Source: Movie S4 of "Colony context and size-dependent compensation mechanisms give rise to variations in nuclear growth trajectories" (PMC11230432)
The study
The authors film human induced pluripotent stem (hiPS) cells, which grow as epithelial monolayer colonies, in 3D over about two days and measure the size and shape of individual nuclei.

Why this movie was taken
It shows the image-analysis output for one untreated colony. WTC-11 cells express endogenously mEGFP-tagged lamin B1, marking the nuclear lamina. A deep-learning model segmented each nucleus from 20x spinning-disk stacks. Single panel: maximum projections of the 3D segmentations, not raw fluorescence. Each colour is an arbitrary Track ID; it does not report intensity or size. Automated tracks cover interphase only and do not continue through mitosis. One stack every 5 min; printed clock 00:00 to 47:20 h:min; scale bar 50 µm.

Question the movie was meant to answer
Can individual nuclei be segmented and followed over time, and how do their number, arrangement and outlines behave?

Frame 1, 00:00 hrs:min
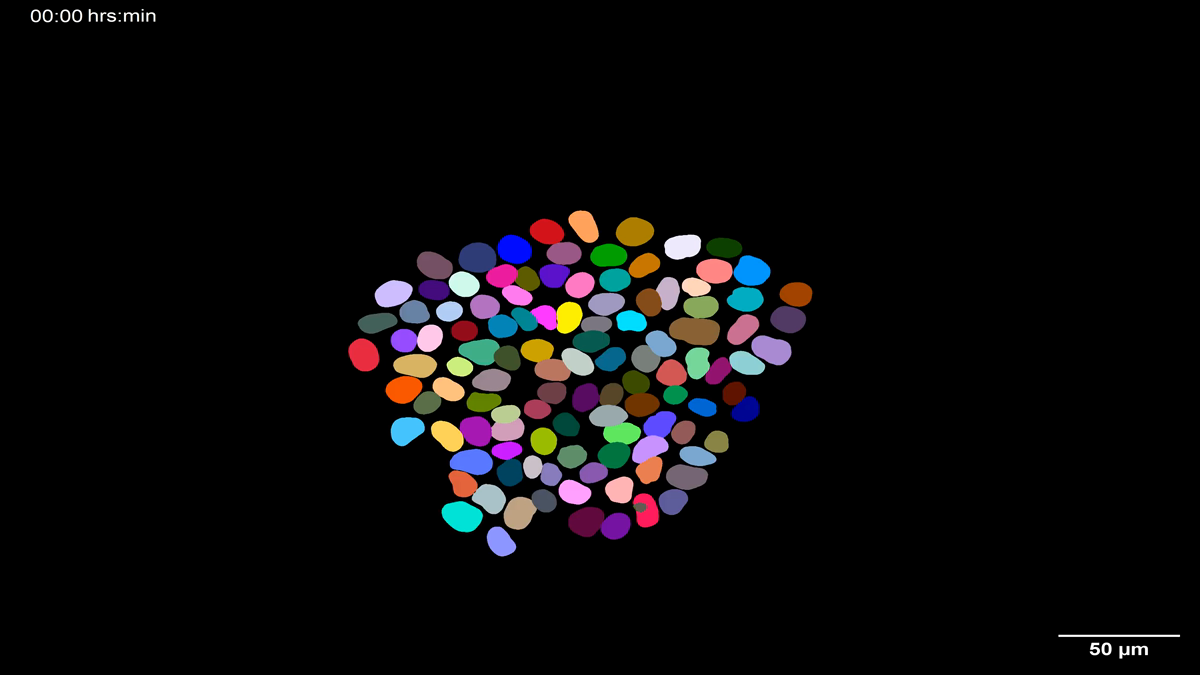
The system is a small epithelial colony of human stem cells, joined to one another in a single layer and dividing without any treatment. Each cell carries tagged lamin B1 in the meshwork beneath its inner nuclear membrane, so the lamina marks the nuclear boundary from which each outline was computed. In cycling cells generally, the nucleus rebuilds its envelope after mitosis, grows through interphase while DNA is replicated, then disassembles the lamina to divide; hiPS cells usually complete this in under a day, so two days should span more than one generation. The experiment asks how individual nuclei grow and change shape as their neighbours multiply.

At the start, roughly 110 interphase nuclei form one cohesive island about 190 µm across, with open substrate around it. The picture is compressed by nearly a fifth in one direction, so the nuclei are rounder than they look. Their differing sizes fit an unsynchronised population, although a projection shows footprint rather than volume. Rim nuclei have broader footprints than those inside, because edge cells spread flatter while crowded interior cells stand taller: the height map of this colony gives medians near 7 and 9.5 µm. Spaces between nuclei are mostly cytoplasm; some may hold mitotic cells, which are not tracked. A tiny object overlaps one nucleus near the lower margin; paired raw lamin and bright-field images show a lamin-bright, refractile body there, most likely the remnant of a dead cell.

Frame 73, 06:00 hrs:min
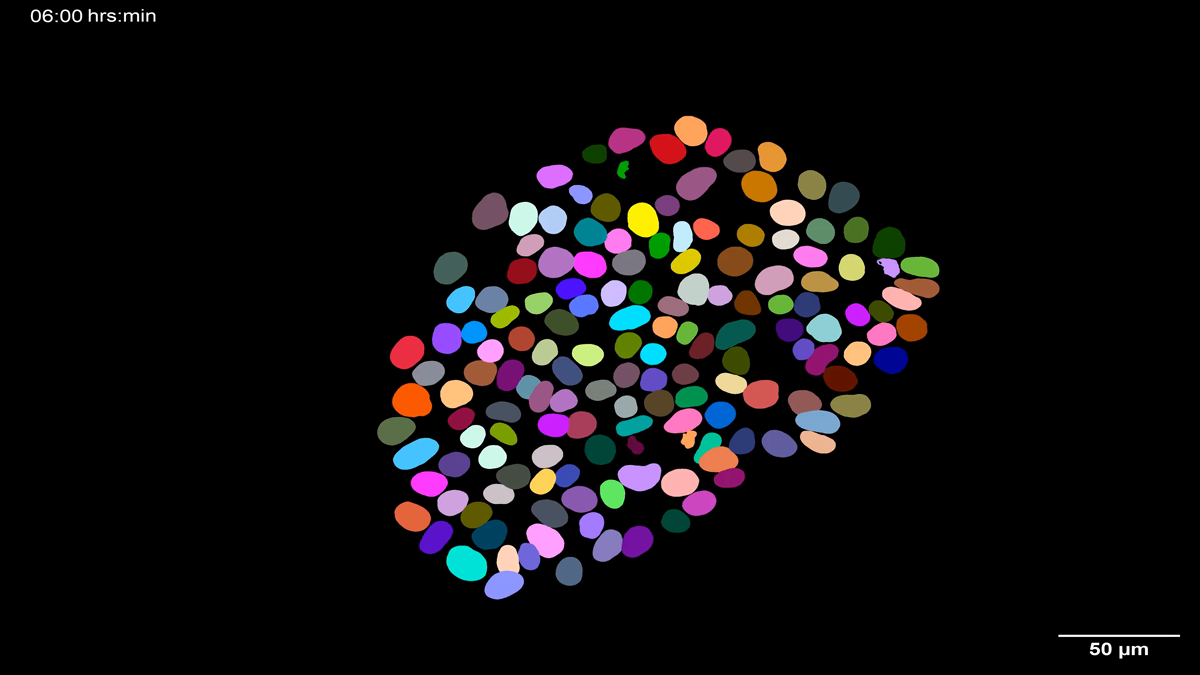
The colony is proliferating and spreading together: tracked interphase nuclei rise from about 110 to roughly 155 in six hours, while the island extends to about 255 by 190 µm. Large nuclei drop out of tracking and smaller, often adjacent ones appear, as expected when mothers divide and daughters rebuild their lamina; the replacements are scattered in place and time, supporting an unsynchronised population. Some surviving nuclei, including one in the upper interior, gain footprint, consistent with interphase growth, though flattening could contribute.

The colony spreads unevenly. One flank advances about 50 µm, while the opposite side moves far less, so stage drift alone cannot explain it. Cells stay cohesive and many keep their neighbours, probably through cadherin junctions. Bright-field images of the same colony show spiky, protruding edges, so rim cells are probably crawling outward while divisions add material behind them.

A few small, ragged outlines may be mitotic or dying nuclei, or segmentation errors. The tiny object noted earlier drops out of tracking within two hours while its host nucleus remains, which favours a dead-cell remnant lying against that nucleus.

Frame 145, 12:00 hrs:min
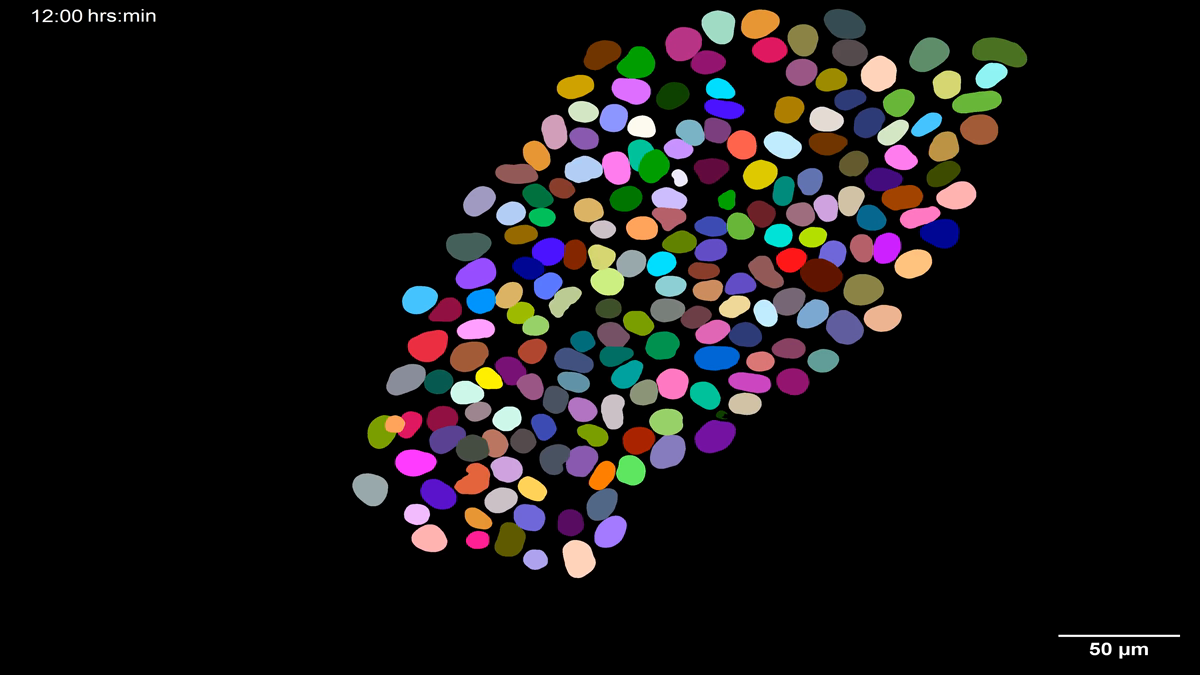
The colony is now lengthening by directed, cohesive movement as it proliferates. Its leading edge advances nearly 100 µm while the opposite end stays in place, stretching the island from roughly 255 to 355 µm without widening. Nuclei near the leading end move about 40–95 µm, and those on the lower flank typically about 40 µm toward that end, whereas many on the opposite flank move only about 10 µm, so cells must be shearing past or rearranging with neighbours. Rim crawling transmitted through junctions is probably responsible.

Tracked interphase nuclei rise from about 155 to 195, a smaller proportional gain than before, though changing mitotic or tracking losses could contribute. A growing nucleus in the upper interior becomes conspicuously large, disappears between 09:00 and 10:00, and is followed by small nuclei nearby, probably its daughters. Elsewhere, a smooth nucleus becomes ragged at 07:00 and is gone by 08:00; lamina breakdown at mitotic entry is likely, though death remains possible. Rim nuclei still have broader footprints and lie flatter than interior ones.

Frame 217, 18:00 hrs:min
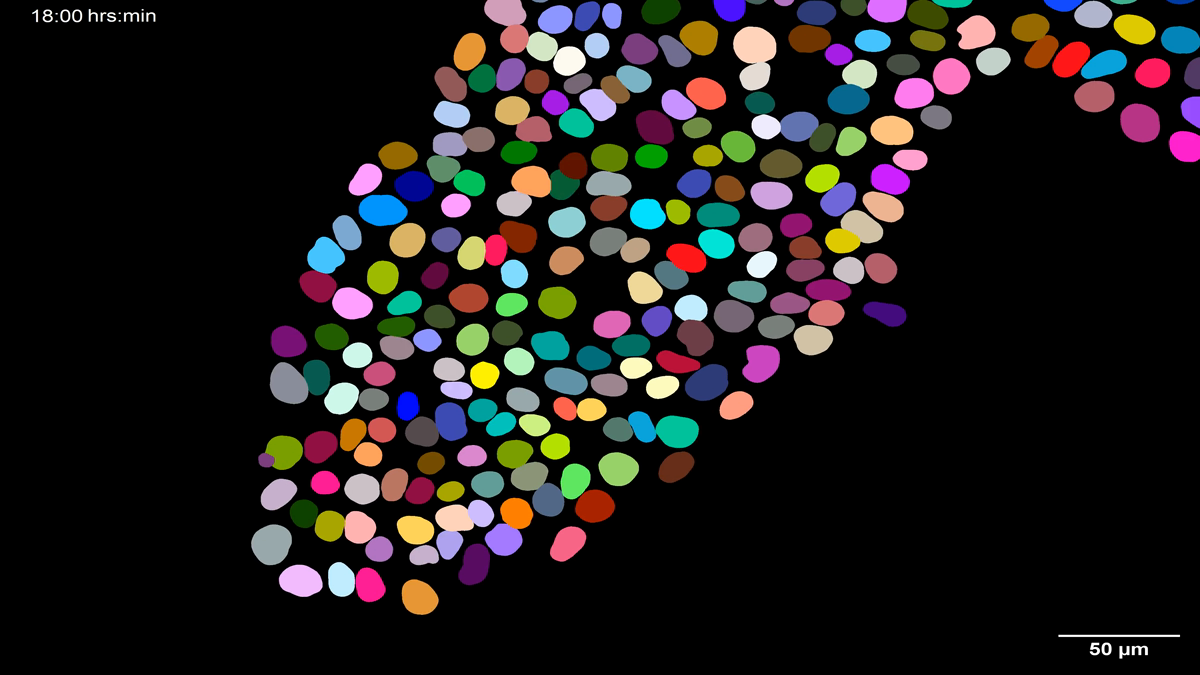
The colony has switched from one-sided advance to spreading from both ends, and a neighbouring cell group has reached it. Rim nuclei at the free end advance about 45 µm outward, those near the neighbour move roughly 50–70 µm the opposite way, and some interior nuclei between them barely shift. That divergence cannot be drift; rim crawling plus added cells probably drives it.

The second group, probably another colony, enters by 14:00 and extends about 45 µm in four hours, against the local movement of the first. Paired bright-field images show both groups pushing protrusions into the gap, touching by about 15:30 and forming a continuous layer by 17:00. By 18:00 the facing nuclei are about one cell spacing apart. Counts no longer describe the whole colony, which now leaves the field.

Division continues asynchronously: one rim and one interior nucleus both turn from smooth to ragged at 14:00 and are gone by 15:00, with small nuclei nearby, consistent with lamina breakdown at mitosis and daughter formation. A small, round outline that rides over rim nuclei at the free end has a different origin: there the raw images show condensed, lamin-bright, refractile bodies, which are probably dead cells being shed.

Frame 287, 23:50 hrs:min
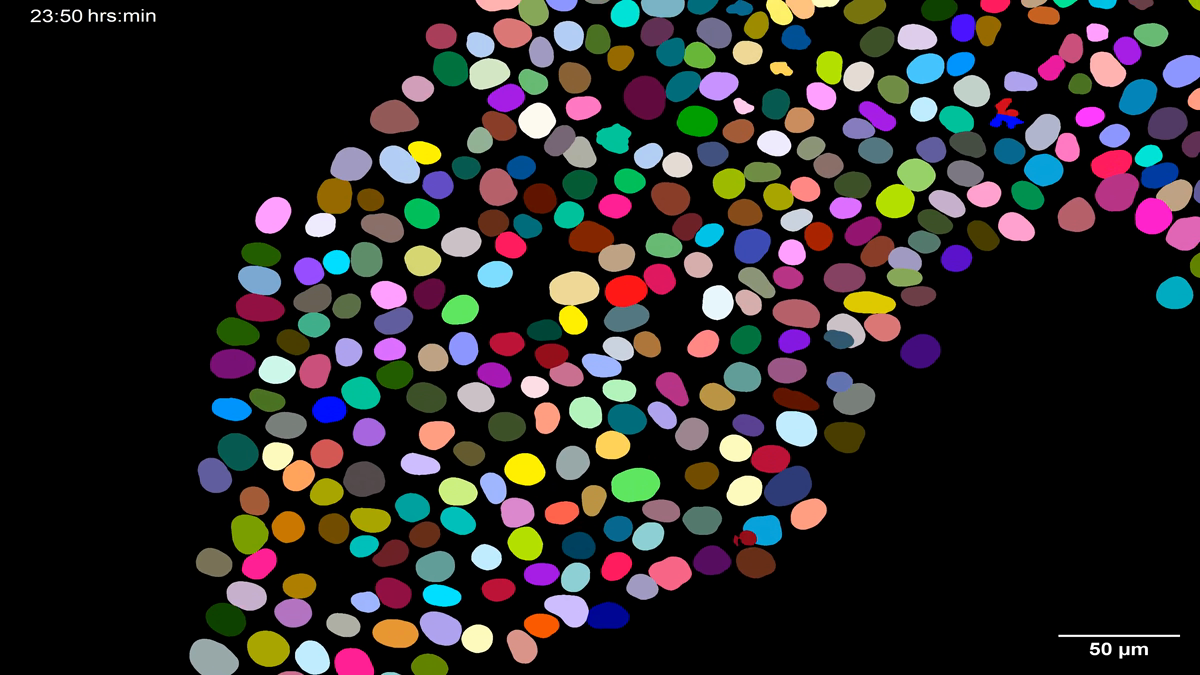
The two cell groups now form one continuous-looking epithelial sheet, which keeps spreading and thinning as its cells divide. Nuclei fill the former gap at ordinary spacing, so the cells have probably formed adherens junctions. The inner corner between the groups advances about 70 µm into the open substrate, much of it by 21:00. In other epithelia such concave edges close by crawling, contractile actin cables, or both; lamin outlines cannot separate these. Rim nuclei at the free end still move about 50–60 µm outward, carrying the end out of view.

Spreading outpaces crowding: mean distance to the six nearest nuclei has risen from about 16 µm at the start to 20 µm. The height map of this colony shows median nuclear height falling from about 9 to 7 µm over the same time, so broader outlines partly reflect flattening.

Division continues through the interior. One large nucleus is replaced by two ragged pieces at 19:00, then two small, smooth nuclei nearby, probably daughters that persist to 23:50. Another fragments around 20:55 with a similar outcome, favouring mitosis over death in both. Ragged paired outlines near the join may mark another division.

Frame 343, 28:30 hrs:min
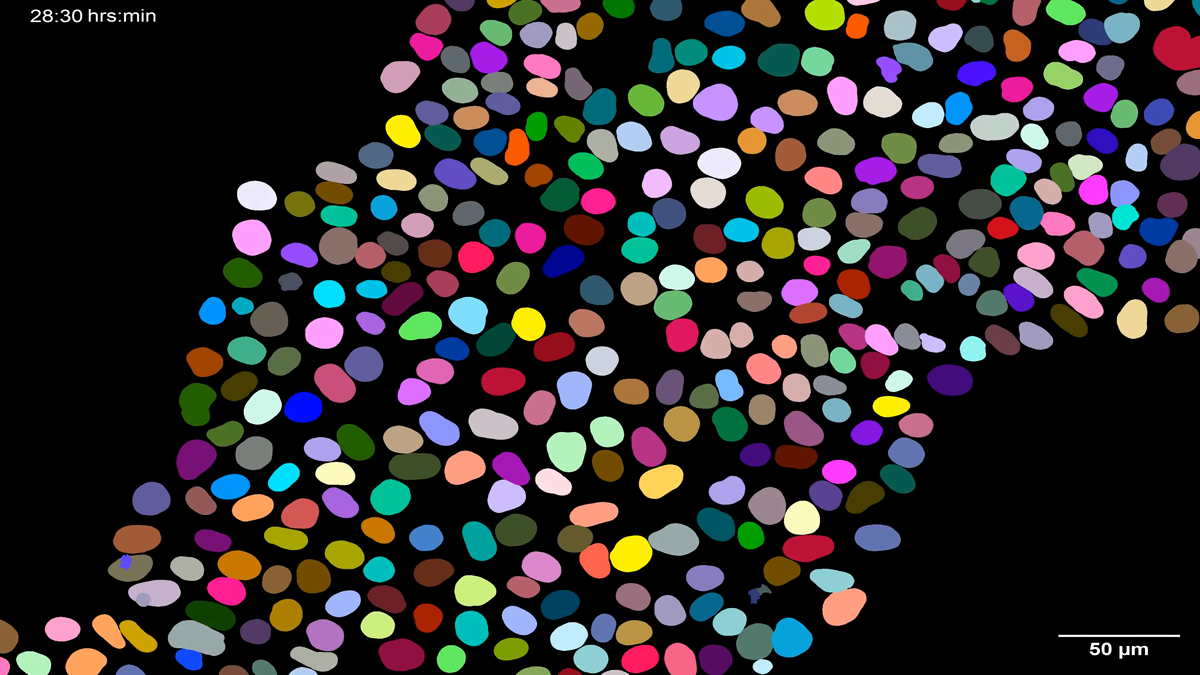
The joined epithelium is now spreading outward on both flanks while its cells keep dividing. One interior nucleus travels about 55 µm toward the lower right flank, whereas a nucleus on the opposite rim moves about 40 µm mainly along its own edge; the upper part of that rim barely advances. The sheet is therefore being stretched and sheared rather than sliding as a block, probably by rim crawling passed through junctions. The concave margin fills further, by about 45 µm where deepest. Nuclei entering from below may belong to another group or to the colony's unseen portion.

Two large neighbouring nuclei vanish between 24:35 and 25:25, and several small nuclei occupy the area by 26:10, most likely daughters. Another very large nucleus disappears after 26:55, and a smooth one near the margin gives way to ragged fragments by 28:30, consistent with mitotic lamina breakdown. Another interior nucleus visibly enlarges. Nuclear spacing widens slightly, to about 21 µm between neighbours, and nuclei keep getting flatter in the companion height map, so spreading more than absorbs the added cells.

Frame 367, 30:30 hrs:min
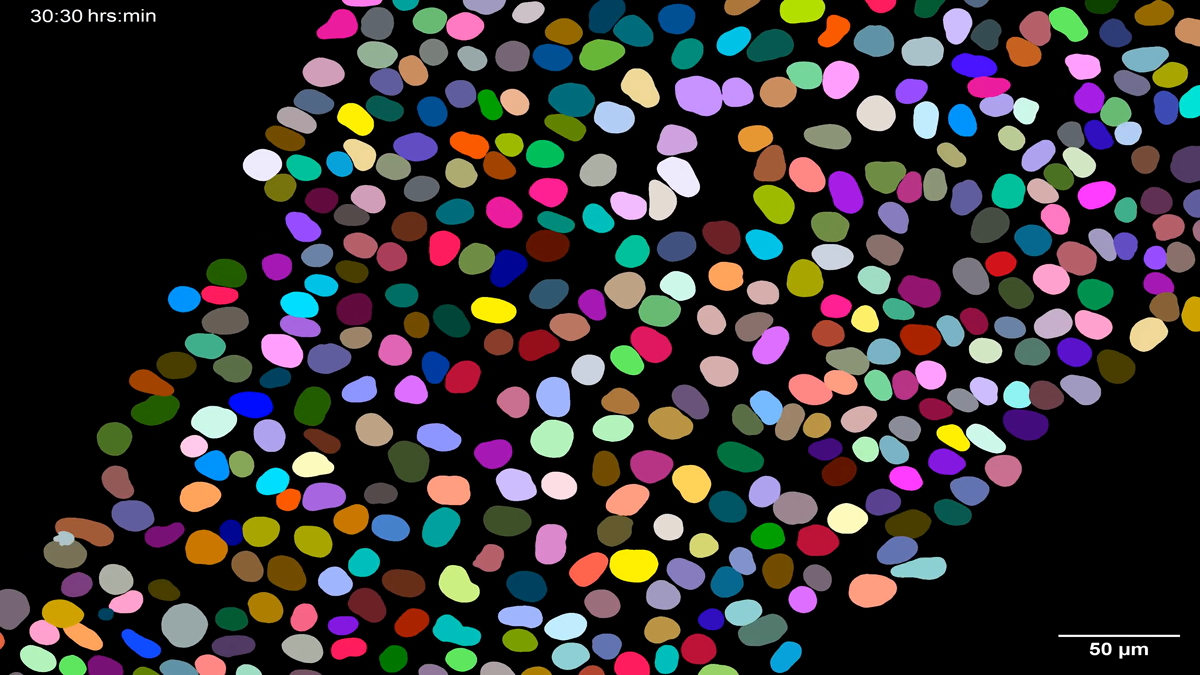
The sheet is now spreading in opposite directions, fastest at the concave margin where the two groups joined. Nuclei lining that corner advance about 30–40 µm in two hours, against roughly 13–25 µm for nuclei farther along on either side, so the notch flattens toward a straight edge. The upper part of the opposite flank, nearly still before 28:30, has now begun to move and advances about 22–33 µm; farther down that flank the shift is about 17–24 µm, while some interior nuclei between them move only about 5 µm, which rules out drift. Rim crawling probably drives this; a contractile actin cable could add to it at the notch, but the outlines show neither.

Mitosis shows its sequence clearly. One large nucleus near the rim is intact at 28:50, ragged at 29:10, absent at 29:30, and replaced at 29:50 by two small nuclei that persist. At least three similar replacements occur nearby. One daughter pair appears small and irregular, then becomes rounder and larger within about 20 min, consistent with post-mitotic nuclear import and envelope expansion.

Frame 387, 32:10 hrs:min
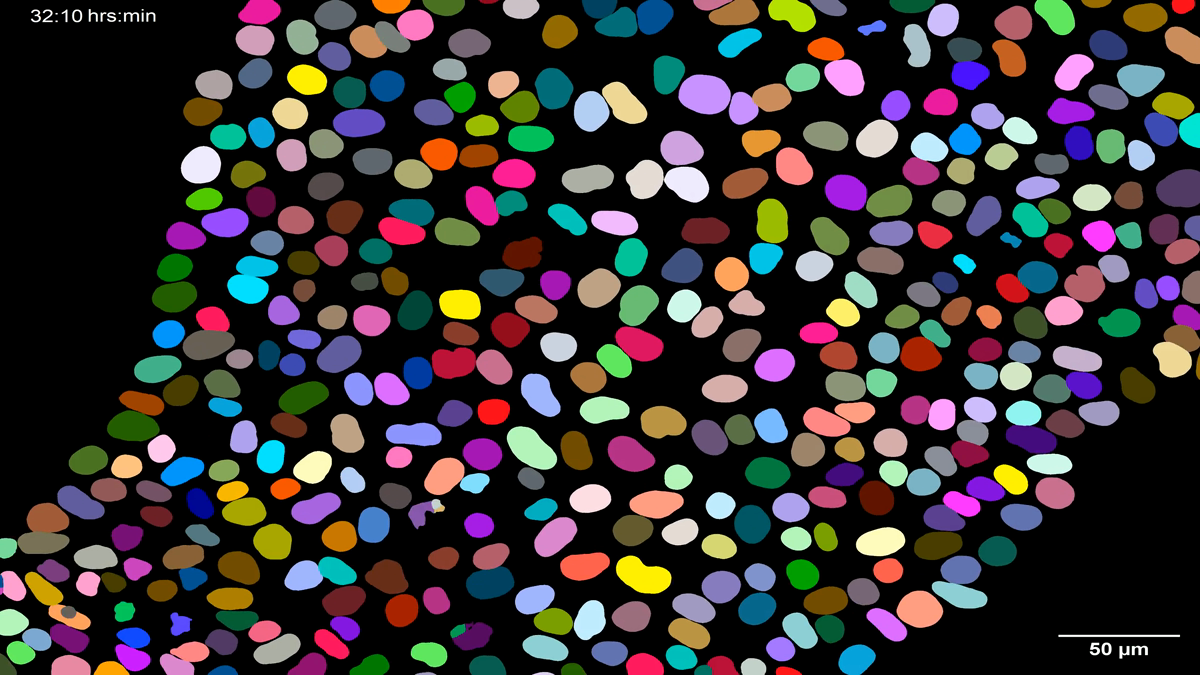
The sheet is now widening almost symmetrically, and divisions continue to feed that spread. Nuclei on the upper part of the flank opposite the former notch advance about 20–32 µm outward in 100 min, matching or exceeding the 20–26 µm at the filling notch. Some nuclei between them shift only 3–6 µm, so the epithelium is stretching in both directions, probably pulled by crawling rim cells.

Mitoses cluster behind the upper flank. One nucleus, intact at 31:20, is absent at 31:35, replaced by two ragged pieces at 31:55 and then by two small, smoother nuclei at 32:10, consistent with lamina breakdown and reassembly around daughters. Two others break into ragged outlines at 31:55 and are untracked at 32:10; they are probably still mitotic, though death is possible. In a gap at the rim, ragged outlines at 30:45 precede two small nuclei by 31:05. These persist, suggesting that newborn cells join the spreading edge directly.

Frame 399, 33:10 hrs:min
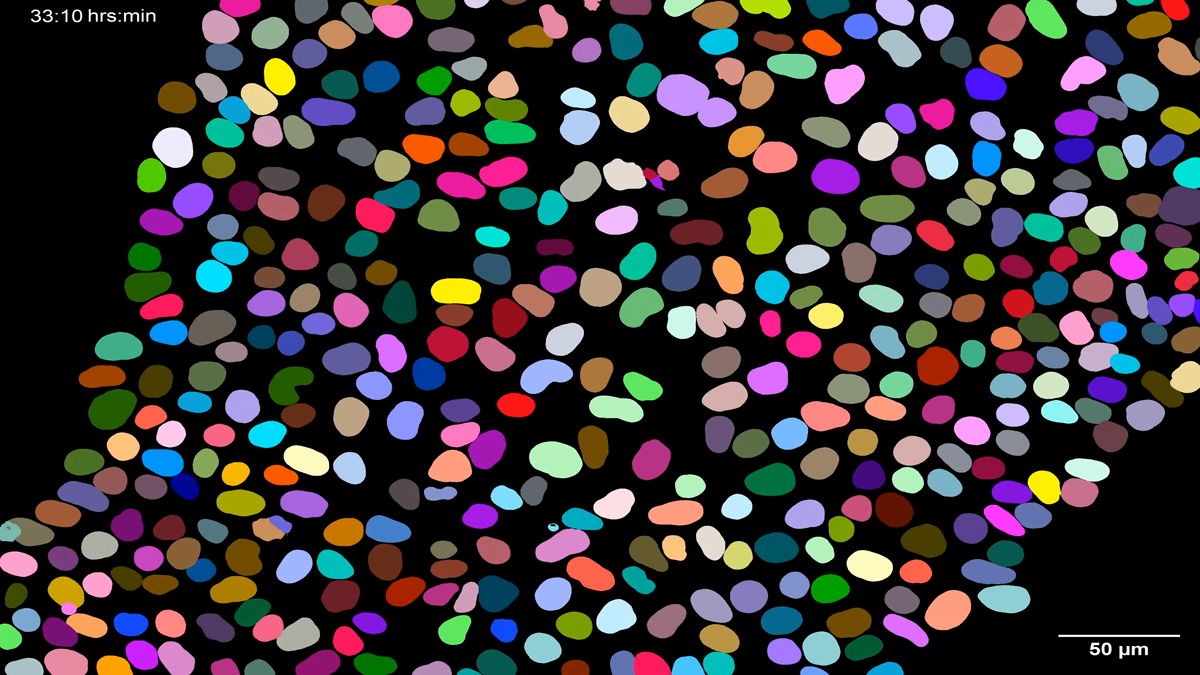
The epithelium keeps widening from both flanks, and cells are now rearranging within its rim. Many upper-flank nuclei advance about 11–15 µm in an hour, but one slightly recessed rim nucleus moves about 24 µm. Another, initially behind the front row, travels about 21 µm to lie exposed between two rim nuclei, so cells probably intercalate as crawling neighbours stretch the edge. The former notch advances about 10–18 µm, while a large interior nucleus shifts only about 5 µm.

Mitosis is well resolved in one interior cell: its nucleus is intact at 32:10, leaves a ragged fragment at 32:20, then disappears; a small nucleus appears by 32:50, with two flanking the site by 33:10, consistent with lamina reassembly around separating daughters. Near the lower rim, two small nuclei appear at 32:30 and become smoother by 32:50.

One surviving nucleus develops a notch from 32:50 that persists, possibly prophase invagination, neighbour pressure or a segmentation error. Another, elongated and indented at first, rounds by 32:50, suggesting nuclei deform as cells rearrange.

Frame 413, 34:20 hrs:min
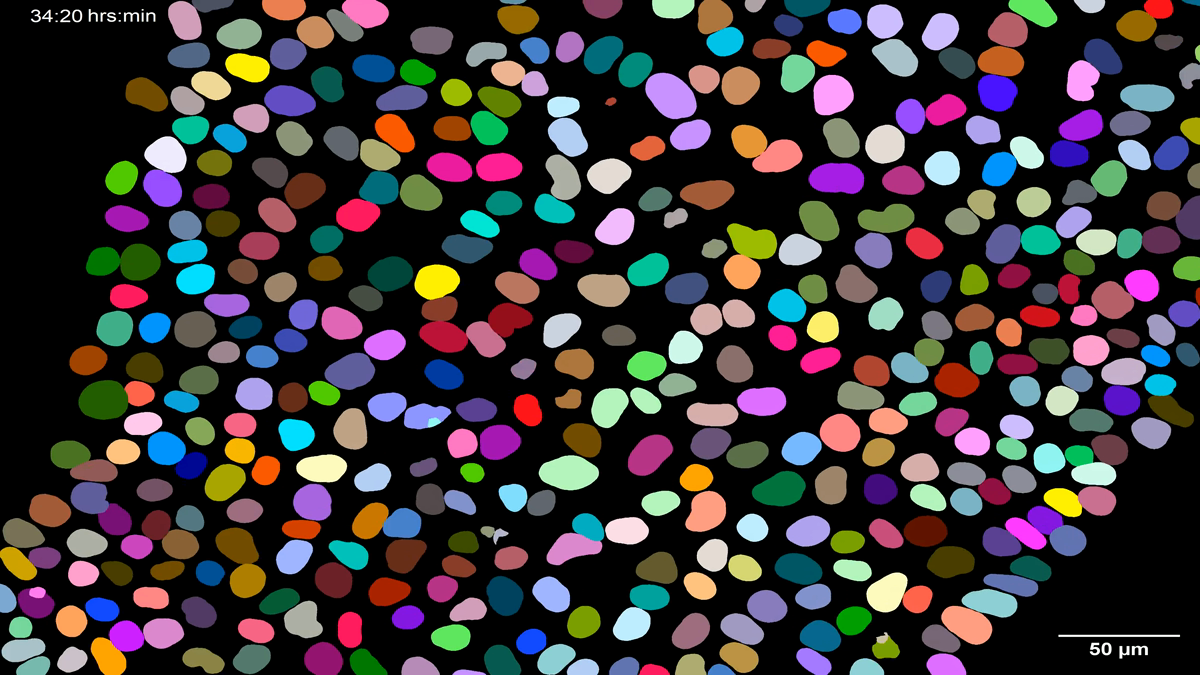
Some cells now fold their nuclei before entering mitosis, while the epithelium keeps widening. One interior kidney-shaped nucleus curves further by 33:35, turns ragged at 33:45 and is absent at 33:55; two small nuclei lie about 25 µm apart near its site by 34:20, probably daughters. Another nucleus notches at 33:55, fragments at 34:10 and then disappears. The notched nucleus in the previous note is also gone, with a small nucleus nearby, so prophase invagination becomes likelier there. In other cells, dynein-driven microtubules help tear the envelope open at this stage (PMC5974750), and such pulling could fold it first.

Several small nuclei fill an interior gap by 33:35. One begins crescent-shaped and becomes a compact oval by 33:55, consistent with envelope reassembly around curved anaphase chromosomes followed by import-driven rounding.

At the upper rim, one nucleus advances about 17 µm while its edge neighbour slips behind it, reversing the earlier front-row insertion. Some opposite-flank nuclei advance 10–19 µm, whereas an interior one moves only about 2 µm.

